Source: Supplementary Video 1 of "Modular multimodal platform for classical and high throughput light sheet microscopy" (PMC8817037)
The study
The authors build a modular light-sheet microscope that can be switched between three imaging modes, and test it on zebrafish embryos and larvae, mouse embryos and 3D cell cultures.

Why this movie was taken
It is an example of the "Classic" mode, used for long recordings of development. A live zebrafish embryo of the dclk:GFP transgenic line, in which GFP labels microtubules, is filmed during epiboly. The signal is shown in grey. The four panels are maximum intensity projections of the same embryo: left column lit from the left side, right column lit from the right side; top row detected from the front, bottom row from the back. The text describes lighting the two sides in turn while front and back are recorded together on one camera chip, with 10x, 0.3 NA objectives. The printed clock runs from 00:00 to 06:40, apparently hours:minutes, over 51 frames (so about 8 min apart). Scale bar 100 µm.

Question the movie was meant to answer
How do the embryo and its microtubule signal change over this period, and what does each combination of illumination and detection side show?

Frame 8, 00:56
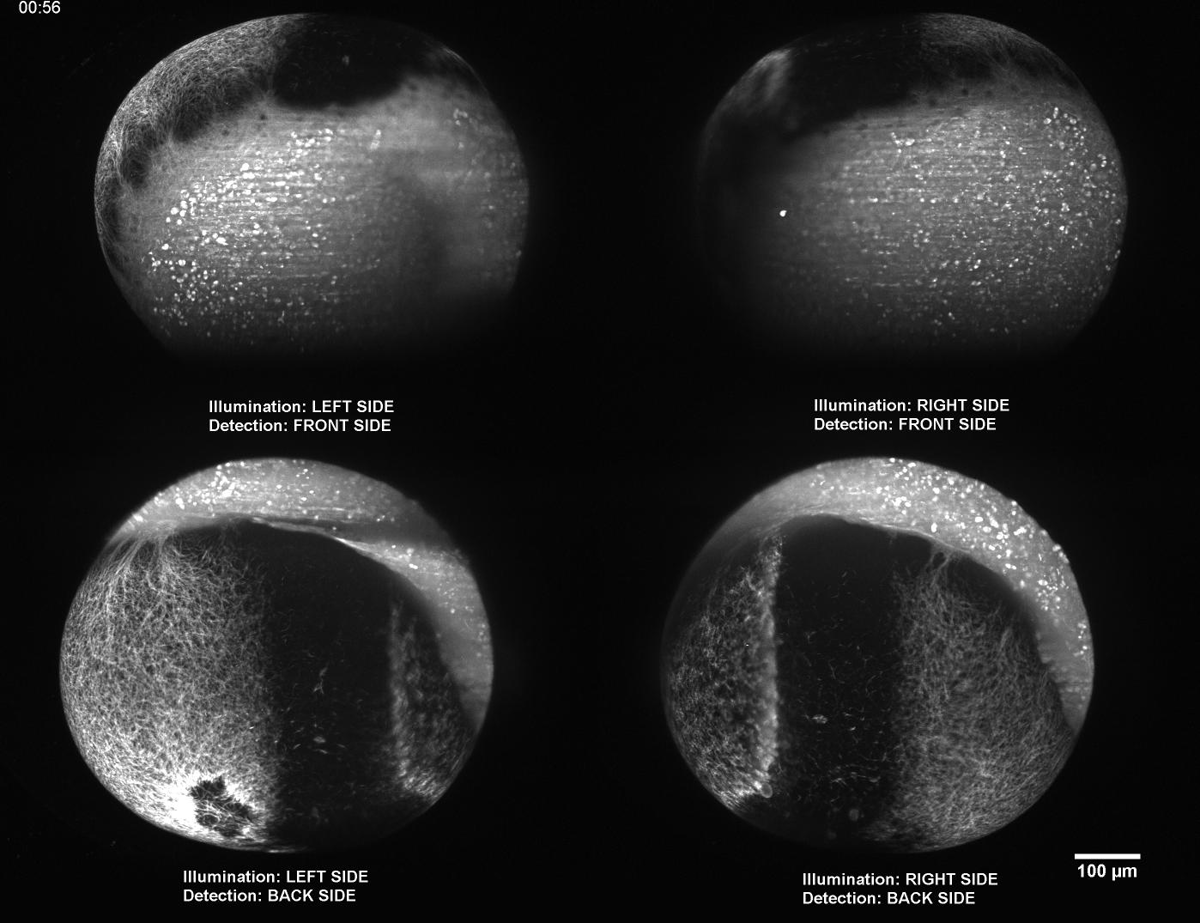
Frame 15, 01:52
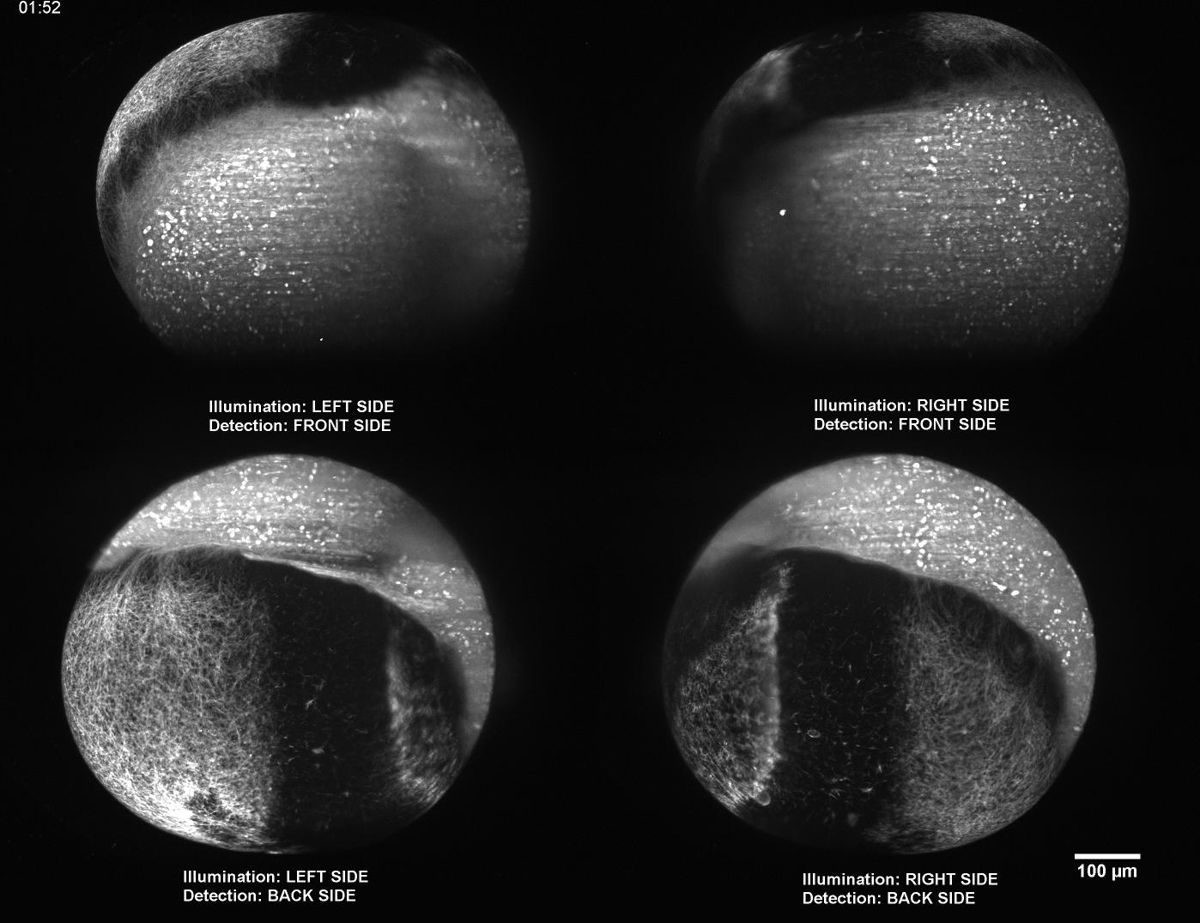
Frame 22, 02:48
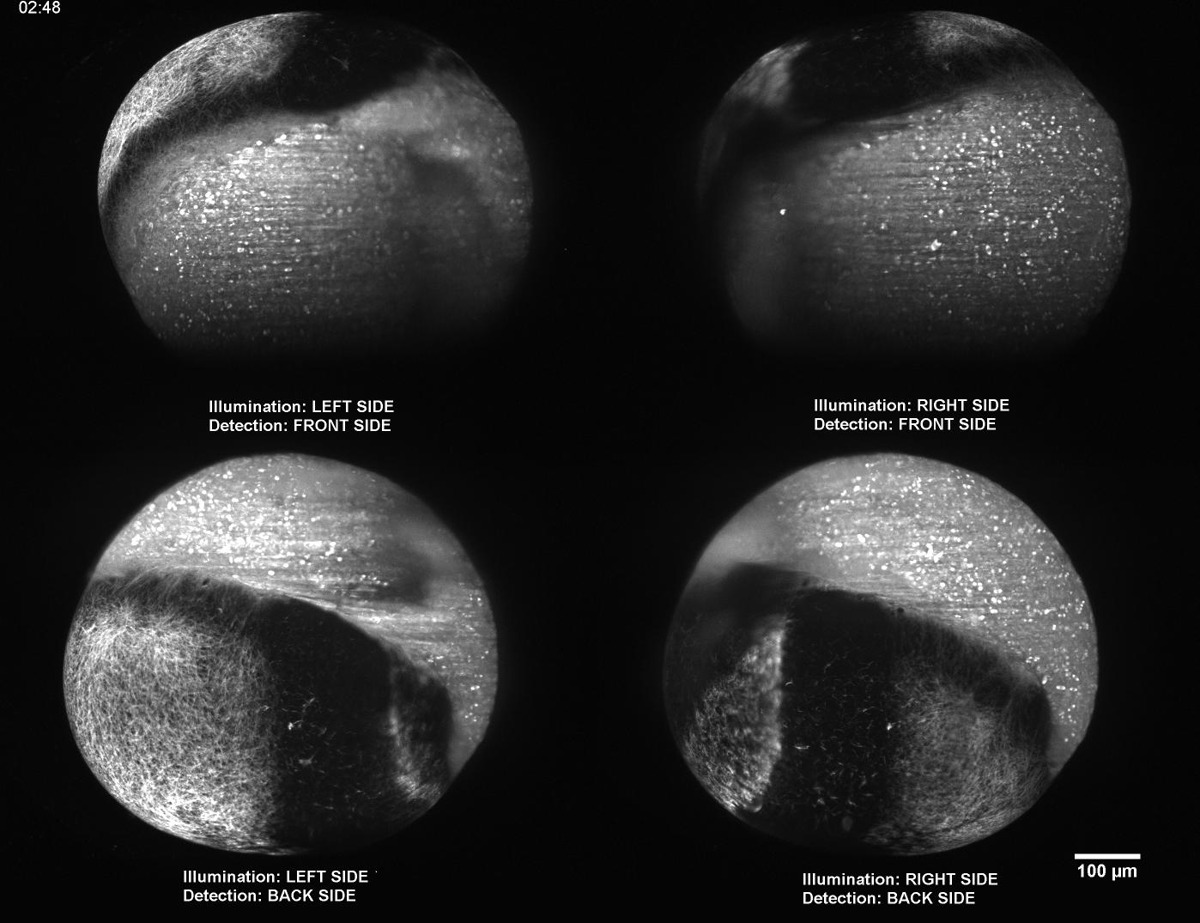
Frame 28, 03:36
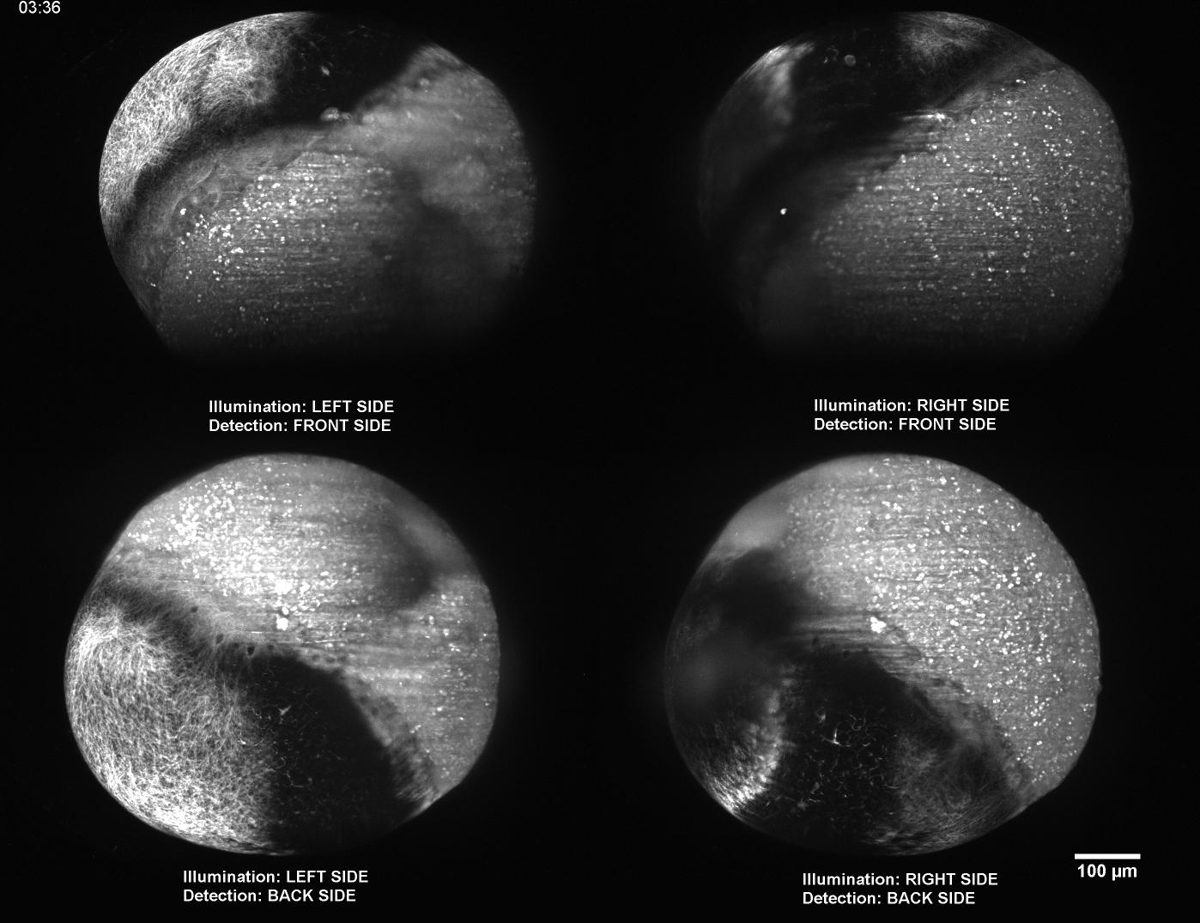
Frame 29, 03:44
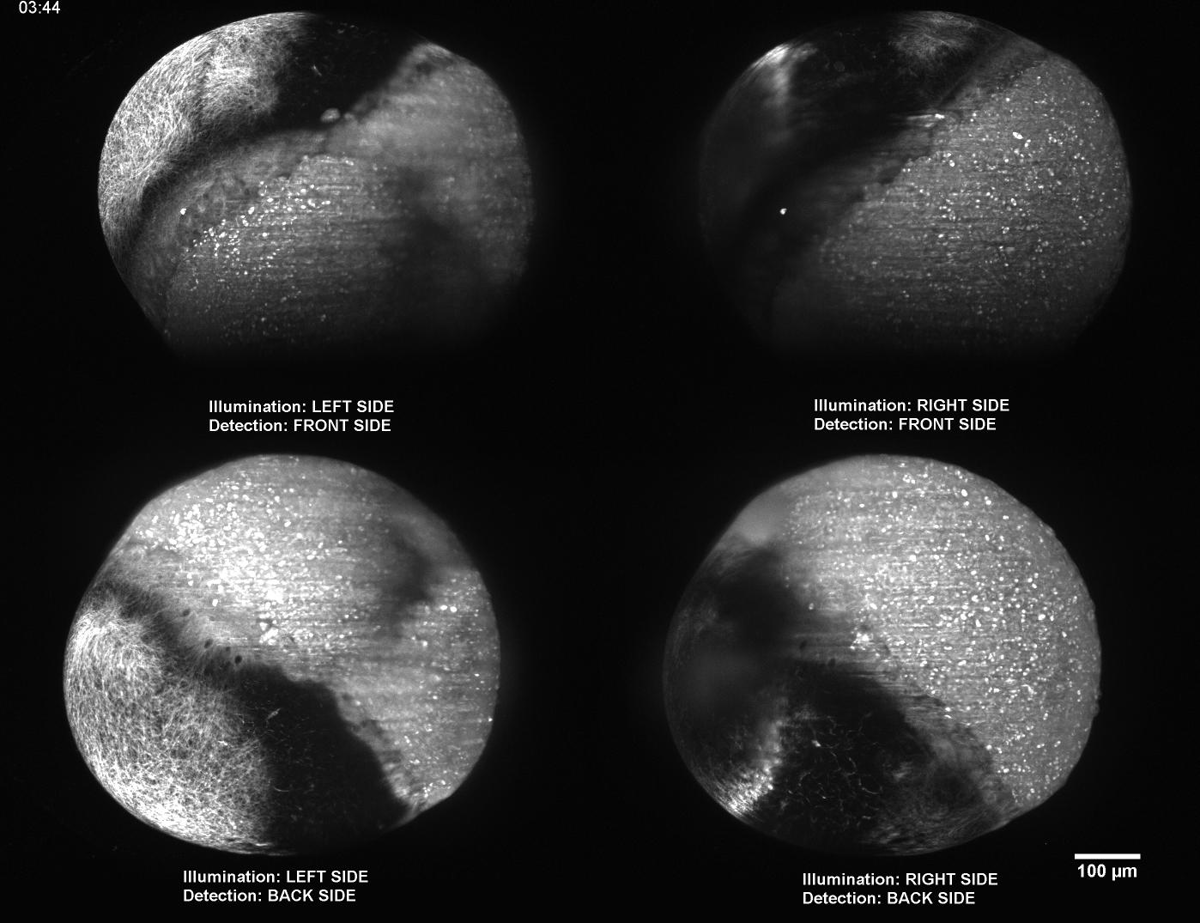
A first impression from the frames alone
The yolk gap fills while a filament-poor belt opens at the opposite edge of the same mesh, as if the array moved as one sheet. Seen: the ragged gap shrinks and is unrecognisable by about frames 18-21, and the belt along the left-flank margin opens over much the same frames (about 13-22). The notes treat these as two events. Inference: one vegetal translocation or convergence of the mesh could remove filaments from the margin and supply them to the gap, with no local disassembly or repair needed. Established: in this reporter line mesh domains are reported to form at the margin and migrate vegetally (PMC8904445). Alternatives are independent regrowth in the gap, depolymerisation at the margin, and foreshortening as roll carries the gap to the limb.

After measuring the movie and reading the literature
Yolk filament gap fills where it sits
In one zebrafish embryo, the one bare patch seen in the yolk's microtubule mesh fills in while the mesh around it keeps its shape, and a dim belt advancing from the cell sheet does not appear to supply it.

Limits first. This is one gap in one embryo, usable in one of four panels; the right-lit view does not show it and no other movie opened labels microtubules. Nothing here reports filament growth directly, so the mechanism is untested.

During epiboly the zebrafish yolk is wrapped in a microtubule mesh. On the back, left-lit view it carries a ragged gap toward the lower limb and a dim belt beneath the blastoderm margin. The first reader proposed that one vegetal slide of the mesh opens the belt and fills the gap.

Both features are real, but the belt's timing is only partly as described: it opens during the stated frames at the left, while at middle columns it already has its width by f9. The mesh can be followed between frames, and its back motion fits a rotation with about 1 px residual. It does move much as one sheet. Whether that is embryo roll is open, because the front mesh does not match.

Sheet movement does not fill the gap. With that movement removed, the gap stays put. From f11 to f20 the mesh on its two sides closes by 3%, yet dark area falls from 1218 to 14 px². As a control, I froze the f10 mesh and carried it through the same poses: 1339 px² of gap remained, or 971 with strong blur. Against this, the gap's contrast at matched tilt changes only modestly, and filaments stacked along an oblique line of sight are not modelled. Part of the bright collar is clipped, so spreading from the collar and new growth cannot be separated.

The belt behaves as a separate event. At both sites measured its edge gains 20 px or more on the mesh, in 4 of 4 tracks on the right flank. Signal lost in the belt is offset just ahead of it, so no export to a distant gap is needed. Its animal-vegetal bundles and nucleus-like holes fit the external yolk syncytial layer, matching bundle realignment near the margin in this line (PMC8904445). That identity is inferred.

The source figures and supplement pages opened do not show either event. PMC8904445 is the nearest paper; what it leaves is a single natural gap followed as it refills. The linked-sheet reading is not supported. What remains is a modest observation. Growing-end comets in the gap, or photoconversion of its collar, would decide how it fills.

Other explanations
A. One sheet slides vegetally, opening the belt and supplying the gap (first reader). For: the back mesh moves coherently, and the front mesh does not match the fitted rotation, so some true sheet motion is possible. Against: the gap is carried in the sheet, which converges only about 3% across it; the belt edge moves 20-33 px over mesh that stays behind. About 7%.

B. Tilt or blur near the limb. For: cosine falls 0.62 to 0.45; ratio at matched tilt changes modestly. Against: the frozen mesh keeps 971-1339 px² of dark area where 14 remain; the minimum nearly doubles at matched tilt. Line-of-sight stacking of filaments is not tested. Sole cause about 12%; contributor about 50%.

C. Spreading from the dense collar rather than growth, a form of in-place fill. For: collar clipping falls from 21% to 7% as the gap fills. Against: unclipped collar mean does not fall (196 to 198), but clipping hides some loss. About 35%.

D. Belt filaments disassemble in place. For: mesh there goes dark without moving vegetally. Against: matching brightening next to it favours local bunching, without excluding loss plus neighbouring growth. About 30%.

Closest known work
Nearest: PMC8904445 (opened), same group and line. Same: yolk mesh forms aster domains that emerge from the blastoderm and move vegetally; bundles thicken and align animal-vegetal near the margin; external yolk syncytial nuclei re-emerge at about 65% epiboly; growing-end signal all over the yolk; gaps with Taxol, bare areas with nocodazole. Left as new: one gap in an embryo not stated to be treated, followed as it clears and refills in a tracked mesh. The line is an overexpression phenotype, so the gap may be peculiar to it.

PMC12132318 (passages opened): bare yolk 0.6% in wild type, 12.7% in dchs triple mutants, with bundling; closure over time not in the passages read.

PMC12912265 (passages opened): yolk array appears normal in camsap2a mutants; no refilling in the passages.

PMC3798184 (keyword search only): no matching passage. The 1993-94 yolk microtubule papers were not opened, so prior description there is not excluded.

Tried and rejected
1. Raw gap area in the image: the surface tilts; replaced by de-rotation and local surface mapping.
2. Gradient-based belt width was noisy; replaced by a threshold edge.
3. Fitted rotation as proof of whole-embryo roll: rejected, the front mesh does not follow it.
4. Nearest-belt tracks: correlation down to 0.33; only rows 170-220 are relied on.
5. Most front blastoderm tracks failed (0.35-0.6).
6. Right-lit view as a second look at the gap: the gap is not visible there.
7. Actin and myosin movies as controls: they cannot show microtubules.

